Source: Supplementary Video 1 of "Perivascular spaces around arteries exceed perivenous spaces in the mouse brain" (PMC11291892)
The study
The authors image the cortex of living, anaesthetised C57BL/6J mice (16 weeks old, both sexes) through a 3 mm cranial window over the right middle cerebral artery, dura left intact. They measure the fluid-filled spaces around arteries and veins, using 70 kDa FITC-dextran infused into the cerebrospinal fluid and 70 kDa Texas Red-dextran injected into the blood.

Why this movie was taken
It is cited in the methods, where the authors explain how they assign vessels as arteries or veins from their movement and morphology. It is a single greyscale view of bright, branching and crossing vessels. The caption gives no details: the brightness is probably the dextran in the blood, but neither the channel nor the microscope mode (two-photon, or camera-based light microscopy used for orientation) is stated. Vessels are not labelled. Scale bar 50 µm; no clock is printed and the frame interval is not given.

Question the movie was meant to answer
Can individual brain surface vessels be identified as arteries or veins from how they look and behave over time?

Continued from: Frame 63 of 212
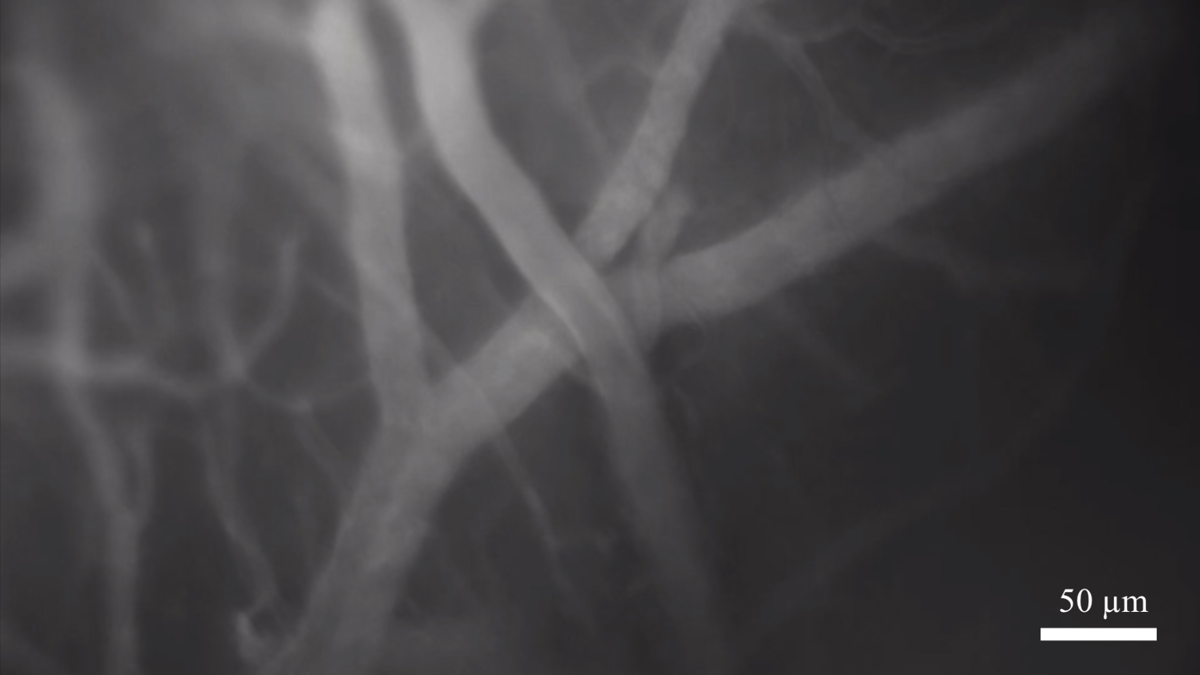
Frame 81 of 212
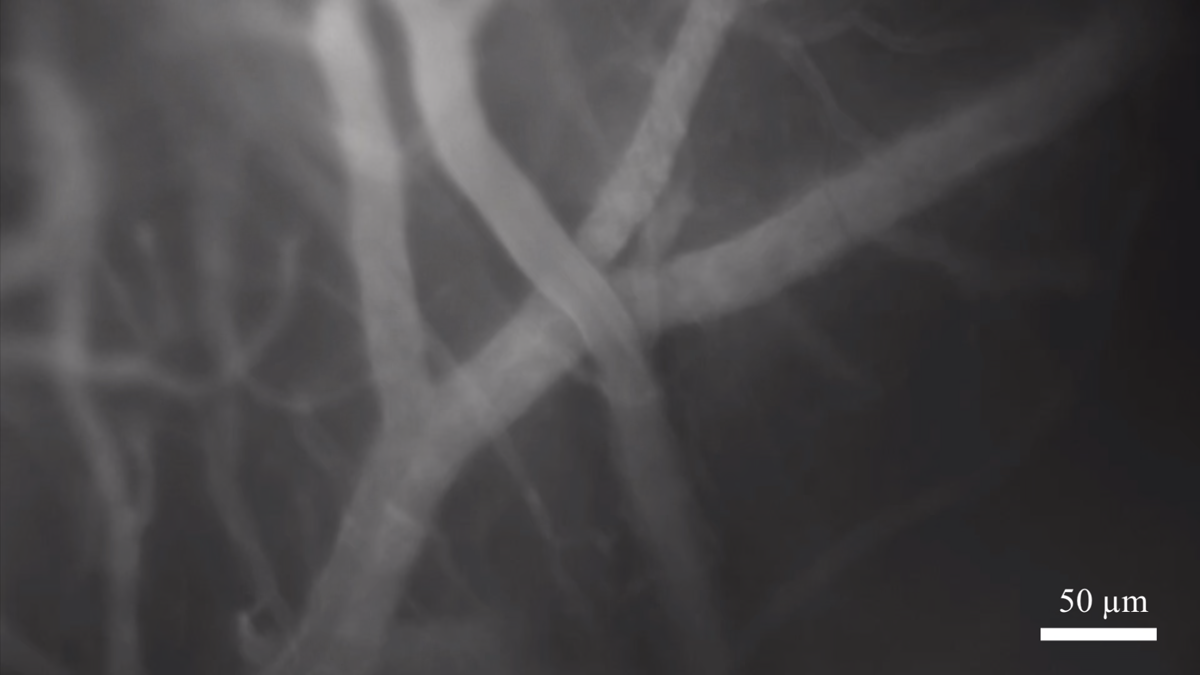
The provisional artery swings strongly again, with side-to-side steps of up to 2 µm. It has also widened slightly over the movie so far: by 54–78 its upstream segment is about 0.4–0.8 µm, or 2–3%, wider than in the opening frames, against about 0.3 µm or less in the mottled vessel and nearby trunk. Slow relaxation of its smooth muscle could do this, but a drift in depth cannot be excluded.

In the last step the scene returns abruptly to its opening appearance: the artery is narrower, its overlap with the trunk is as at the start, and the trunk's glow is brighter. So many simultaneous resets suggest that the recording has restarted, and that the artery has not suddenly constricted.

Red cells keep passing through the presumed veins: the mottled vessel ends with coarse pale patches, and a narrow pale band lies across the trunk beyond the junction. The sharp step from brighter to dimmer in the artery just beyond the crossing has been there since the start, so it is fixed overlap or depth, not a blockage.

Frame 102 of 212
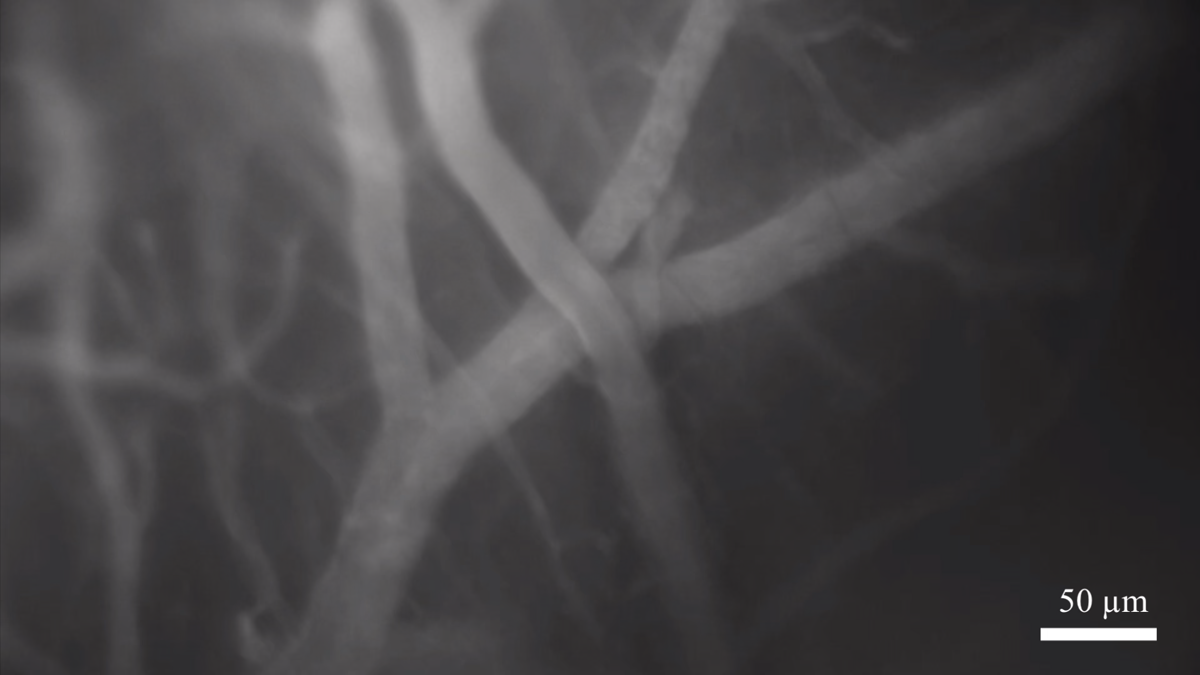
The movie is now replaying the same stretch of blood flow. The picture at frame 87 repeats that of frame 3 down to the arrangement of red cells in the mottled vessel, which living flow would not recreate. The abrupt change around frame 81 was therefore a restart, and what follows samples the same short recording again, mostly at moments not shown before. Likenesses to earlier events are no longer independent evidence.

The added moments still show the provisional artery swinging over about 2.4 µm, two to seven times the movement of its neighbours, with little net change in width.

In the vessel joining the trunk, a bright oblique band about 11% brighter than usual appears in one picture and is gone in the next. A passing plasma-rich stretch, with few red cells to block the dye's light, fits so brief a flash, though a fine vessel crossing there may shape it. The trunk's pale cross-band beyond the junction also vanishes. The step in the artery beyond the crossing stays where it was. Flow direction remains unread.

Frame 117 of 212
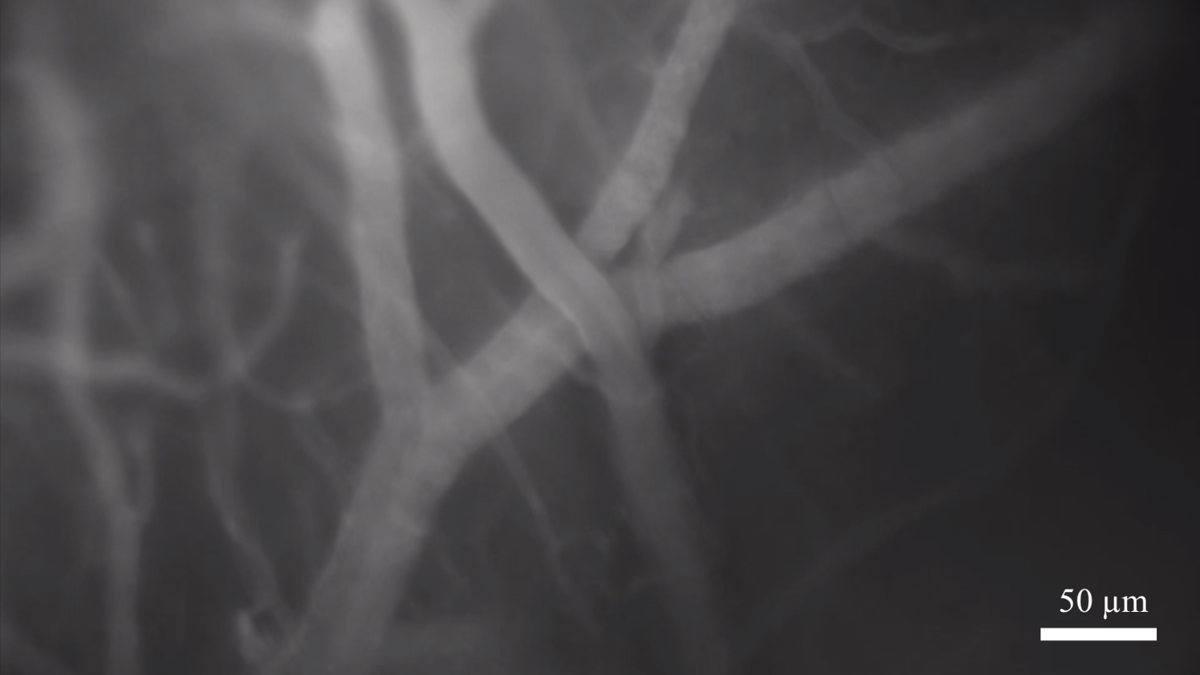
The provisional artery keeps swinging from side to side, by about 1–2 µm at every new picture and reversing each time, while the mottled vessel, trunk and joining vessel stay within 0.5–0.9 µm. So regular a reversal looks rhythmic, as a pulse would, but the movie's sampling is too sparse to give the rate.

This is still the replayed recording: the picture at frame 117 repeats that of frame 30, with the same red-cell pattern in the mottled vessel. The other pictures show mainly new moments of it. In them the trunk's pale patch beside the artery brightens slightly and then drops. Its site is brighter than its surroundings throughout, so overlap with the artery is the simplest explanation, and its return in the same place carries less weight now that the recording repeats.

In the mottled vessel coarse patches and finer grain replace one another, as passing red cells would produce. The step in brightness just beyond the crossing stays fixed while the artery's lumen continues past it. Flow direction is still unread.

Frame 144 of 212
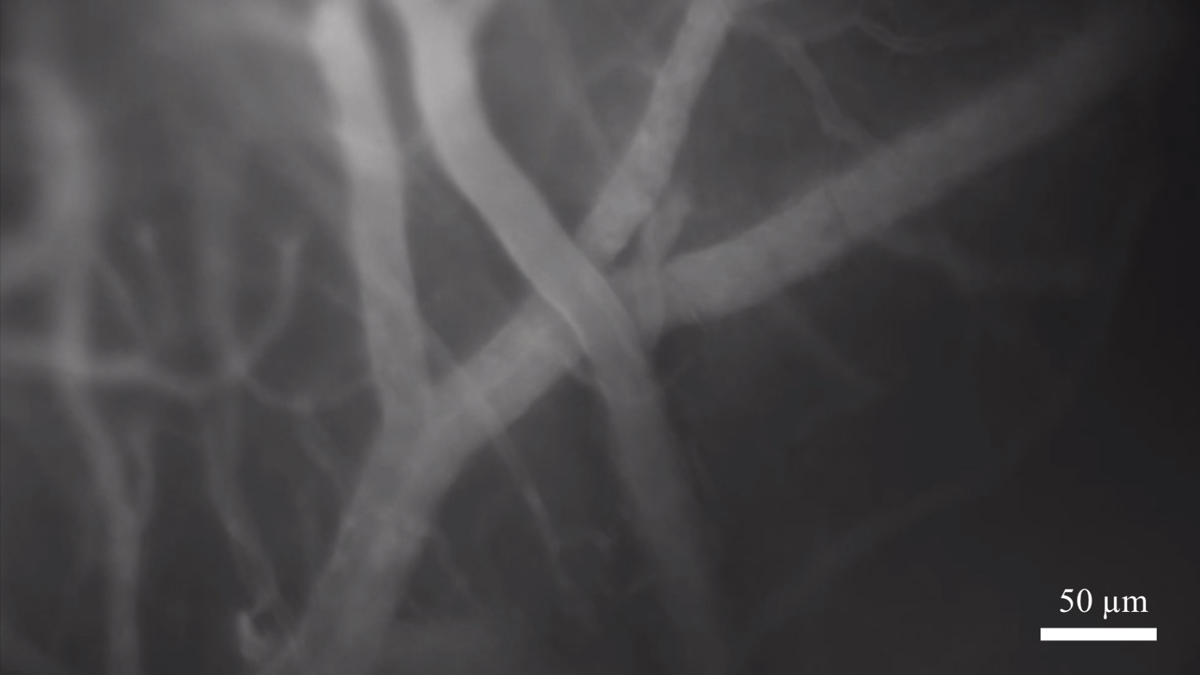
Blood keeps passing through the mottled presumed vein, where red cells appear in several different arrangements. A bright clump forms close to the crossing and weakens, the lumen becomes more even, narrow dark oblique gaps then cut across it, and finer grain and softer patches follow. The outline stays steady throughout. Clusters of unlabelled red cells separated by labelled plasma fit this better than focus. The texture is wholly replaced from one picture to the next, so the gaps give no direction.

The provisional artery swings again, over about 1.7 µm, with its largest step around frame 132 when the joining vessel also shifts by nearly 1 µm. Some of that step is therefore shared tissue movement, but the artery still moves further. Its lumen stays smooth.

Smoothness is still not specific to arteries, because the vessel joining the trunk is just as even. Faster flow, exposure blur or depth could hide red cells in either type. Sideways movement separates these vessels better than texture does.

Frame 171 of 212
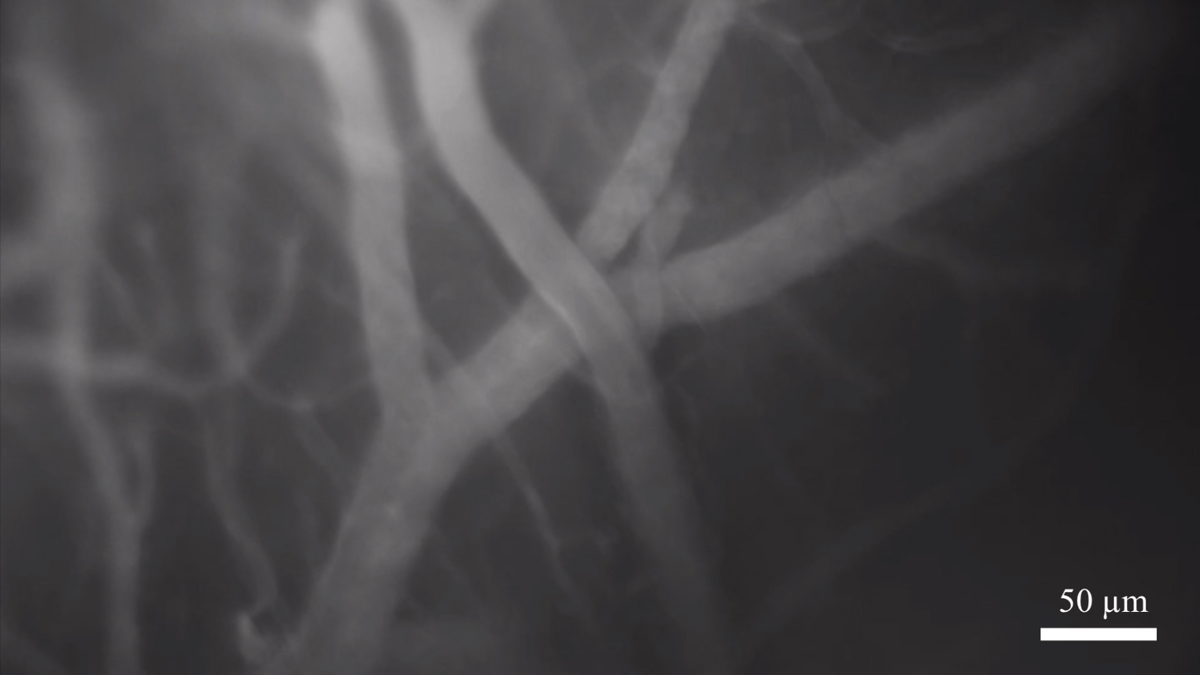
A plasma-rich stretch probably shoots through the thin vessel overlying the trunk: around frame 159 a short length of it flashes about 14% brighter than usual and is back to normal at the next picture, while the neighbouring vessels hold their brightness. In a vessel this narrow, a gap between red cells would briefly let the labelled plasma shine; a change of focus would be expected to alter its neighbours too. The joining vessel likewise shows a bright speck and oblique streak near the junction for a single picture.

The provisional artery swings over about 2 µm, more than twice its neighbours' movement. It is again slightly wider than after the restart, by about 0.4–0.8 µm, but this is the same slow widening replayed, so it is not a second dilation; frame 162 repeats frame 72.

The mottled vessel changes from coarse clumps to small bright specks, a softer lumen and renewed grain within a steady outline, consistent with red-cell passage. The trunk's pale patch brightens over a few pictures and then weakens in its usual place. Flow direction is not shown.

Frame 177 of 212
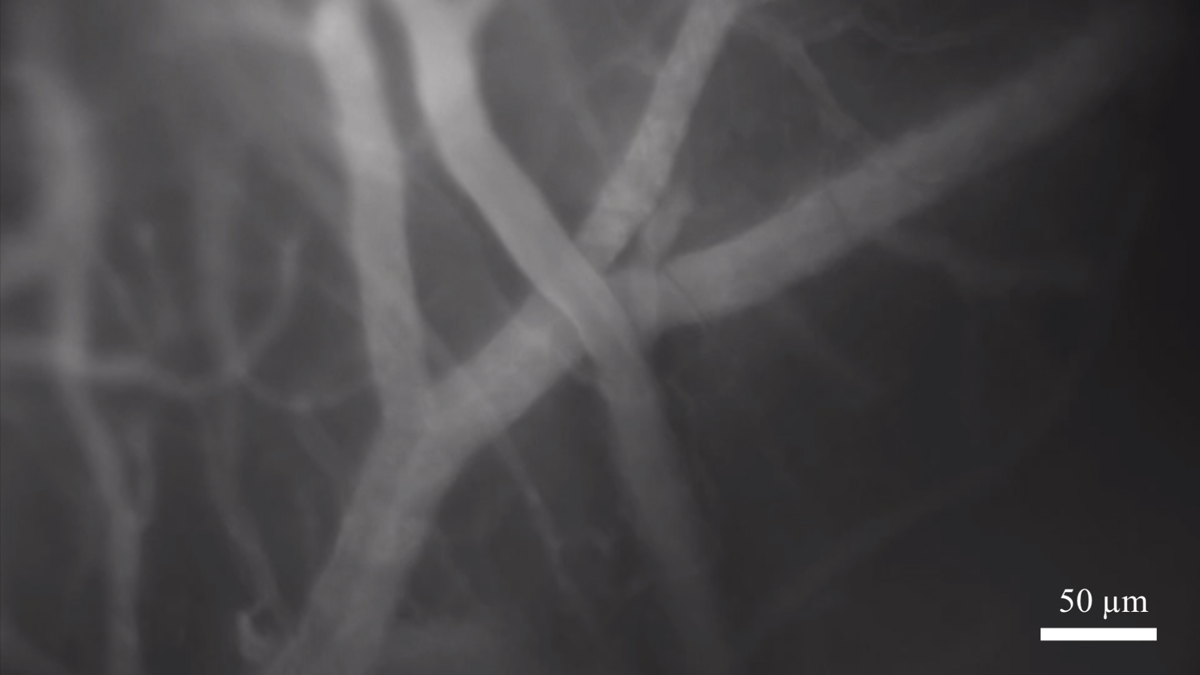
The recording restarts here for a second time. In the last step the provisional artery's edge at the crossing, its streaks, the trunk's glow and the artery's width all return together to the state of the opening frames, as they did around frame 81. The apparent narrowing of the artery, about 1.5 µm upstream, therefore belongs to the replay, and is neither a constriction nor a focus shift of the living cortex.

Within this short stretch the artery is again displaced sideways, by 1.2 µm and then 1.5 µm the other way. Only the first swing is certainly real movement, because the second spans the restart; the joining vessel moves by about 0.2 µm and the mottled vessel and trunk by less than 0.5 µm.

The mottled vessel ends with brighter fine grain and oblique pale bars, a different arrangement of red cells. Thin dark lines lying across the trunk beyond the crossing extend past its edge, so they are not gaps in its blood; they may be unlabelled fibres in the overlying meninges, since the dura is intact.

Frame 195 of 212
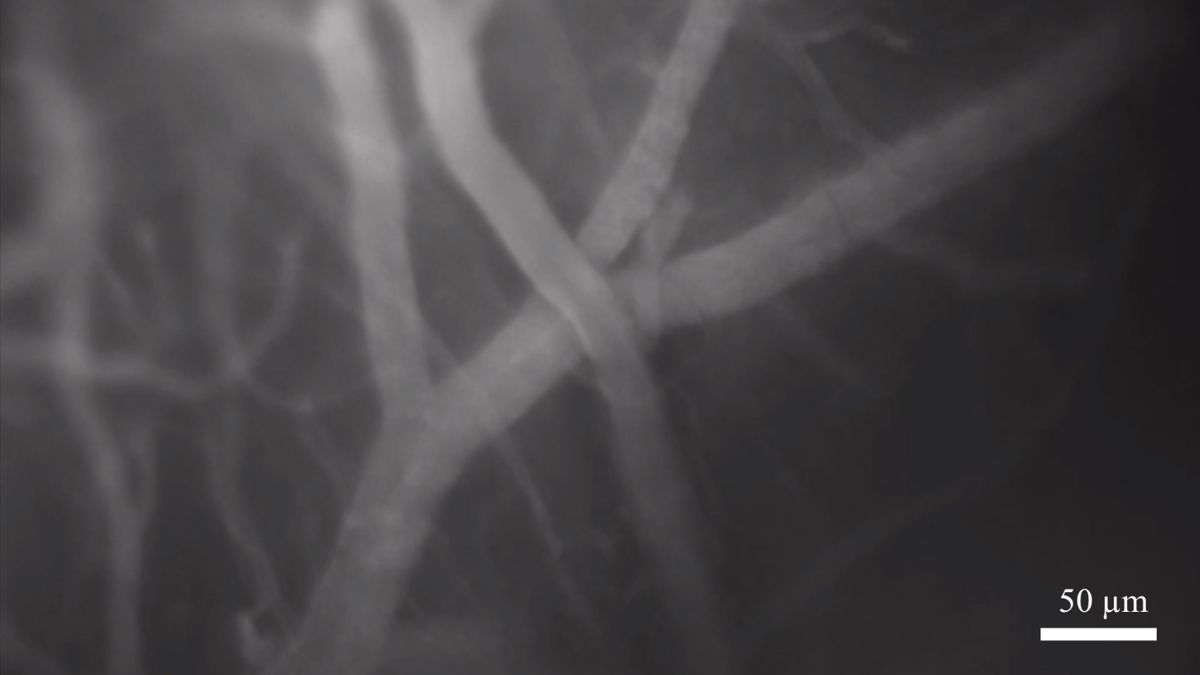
The same stretch of flow plays a third time. Frame 180 repeats frame 1, frame 183 repeats frames 3 and 87, and frame 195 repeats frame 102, each with the same red-cell pattern in the mottled vessel. Those pictures add no new biology, but they show how reproducible the readings are: the provisional artery lies at the same place each time to within about 0.1 µm, so its swings of 1–2 µm are far larger than measuring error.

In the pictures between, the artery again moves over about 1.9 µm while the other vessels stay within 0.5–0.9 µm, and its lumen stays smooth.

The mottled vessel shows oblique bars, coarse patches and fine grain in turn within a steady outline, consistent with red cells passing through labelled plasma but giving no direction. The thin vessel overlying the trunk brightens and fades, as intermittent red cells and plasma would make it do. The trunk's pale patch brightens briefly beside the artery, where overlap adds light in every picture.

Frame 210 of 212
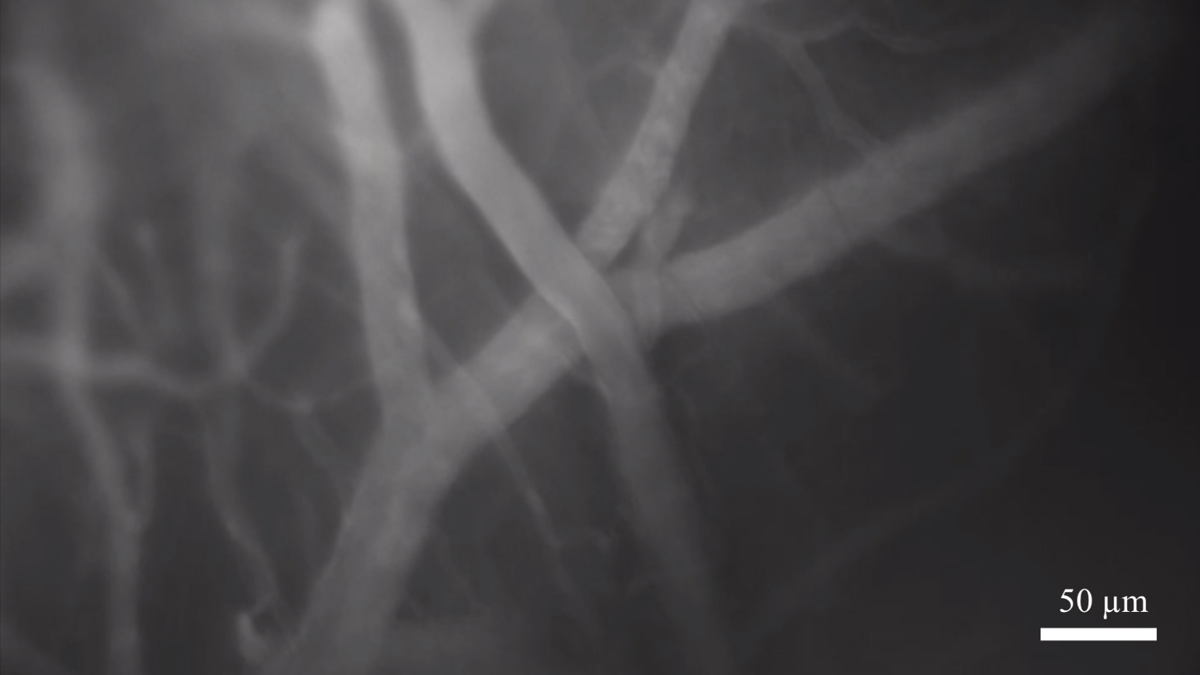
The provisional artery ends the movie as it began, swinging over about 2 µm while the mottled vessel, trunk and joining vessel move by 0.5–0.8 µm. Most of this stretch is a repeat: frames 198, 201 and 207 show again the pictures of frames 105, 108 and 120, so only the remaining views are new.

In the last of these, a small bright speck appears along the joining vessel's edge near the junction; it could be passing plasma or a fine vessel crossing there. The mottled vessel ends with coarse pale patches within steady walls, one more arrangement of red cells in labelled plasma. The trunk's pale patch stays in its usual place beside the artery.

With the movie almost over, the smooth vessel that crosses the trunk without a junction is also the vessel that sways most, which makes artery the likely label. Its width shows no pulse larger than the variation in its neighbours, and the sways cannot be timed against the heartbeat. Venous convergence has not been demonstrated, because flow direction was never readable.

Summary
Pial arteries bring pulsing blood to the cortex and veins collect slower blood, each beside its own perivascular space. Here the smooth vessel that crosses over the trunk repeatedly swayed from side to side by up to about 3 µm, an eighth of its 25 µm diameter (largest step between frames 42 and 45). The mottled vessel, nearby trunk and joining vessel moved about a third as much, and both artery edges shifted together, so it was displaced without dilating. Its own pulse rocking a curved segment is the likely cause. In the mottled presumed vein, the red-cell texture was completely replaced at each new picture within steady walls, so blood kept flowing. The thin vessel over the trunk (frame 159) and the joining vessel (frame 84) flashed bright in single pictures, probably plasma-rich stretches. The artery widened by roughly 2–3% between the opening frames and 54–78. No vessel became blocked. The movie holds each picture for about three frames and replays one short recording, restarting near frames 81 and 177, with exact repeats such as frames 1 and 180; later likenesses are not independent events.

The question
The movie answers the question largely, though not completely. Behaviour over time singles out one vessel: the smooth one passing over the trunk sways far more than the rest (frames 24–33, 42–51, 81–117), and with its crossing without a junction this makes it probably an artery. The mottled vessel and trunk, which stay nearly still and join into one network, are probably veins. Texture is an imperfect clue, because the joining vessel is as even as the artery (frame 144). The artery's quick width changes are no larger than its neighbours', so no dilating pulse is shown; without a clock the sway cannot be tied to heartbeat or breathing. Flow direction is unreadable, so venous convergence is unproven.

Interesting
Upstream of the crossing the artery sways together with its bend, while beyond the crossing it tends to move the opposite way. It may rock like a flexing hose, which would squeeze one side of its perivascular space while opening the other; in other mice, fluid there pulses with the heartbeat [PMC6242982]. I am confident of the upstream sway, less so of the reversal. Fast imaging with an ECG and tracer in the space would test it.

The artery's slow widening (frames 1–78, replayed at 81–174) exceeds that of the mottled vessel and nearby trunk. Vasomotion is possible, but a drift in depth could mimic it; my confidence is low. A longer, continuous recording with depth stacks would decide.

Thin dark lines lie across the trunk beyond the crossing (frames 36, 144, 210) and extend past its edge, so they may be meningeal collagen or nerve fibres. I am moderately sure they lie outside the blood, but their identity is a guess. Second-harmonic imaging and nerve labelling would test it.

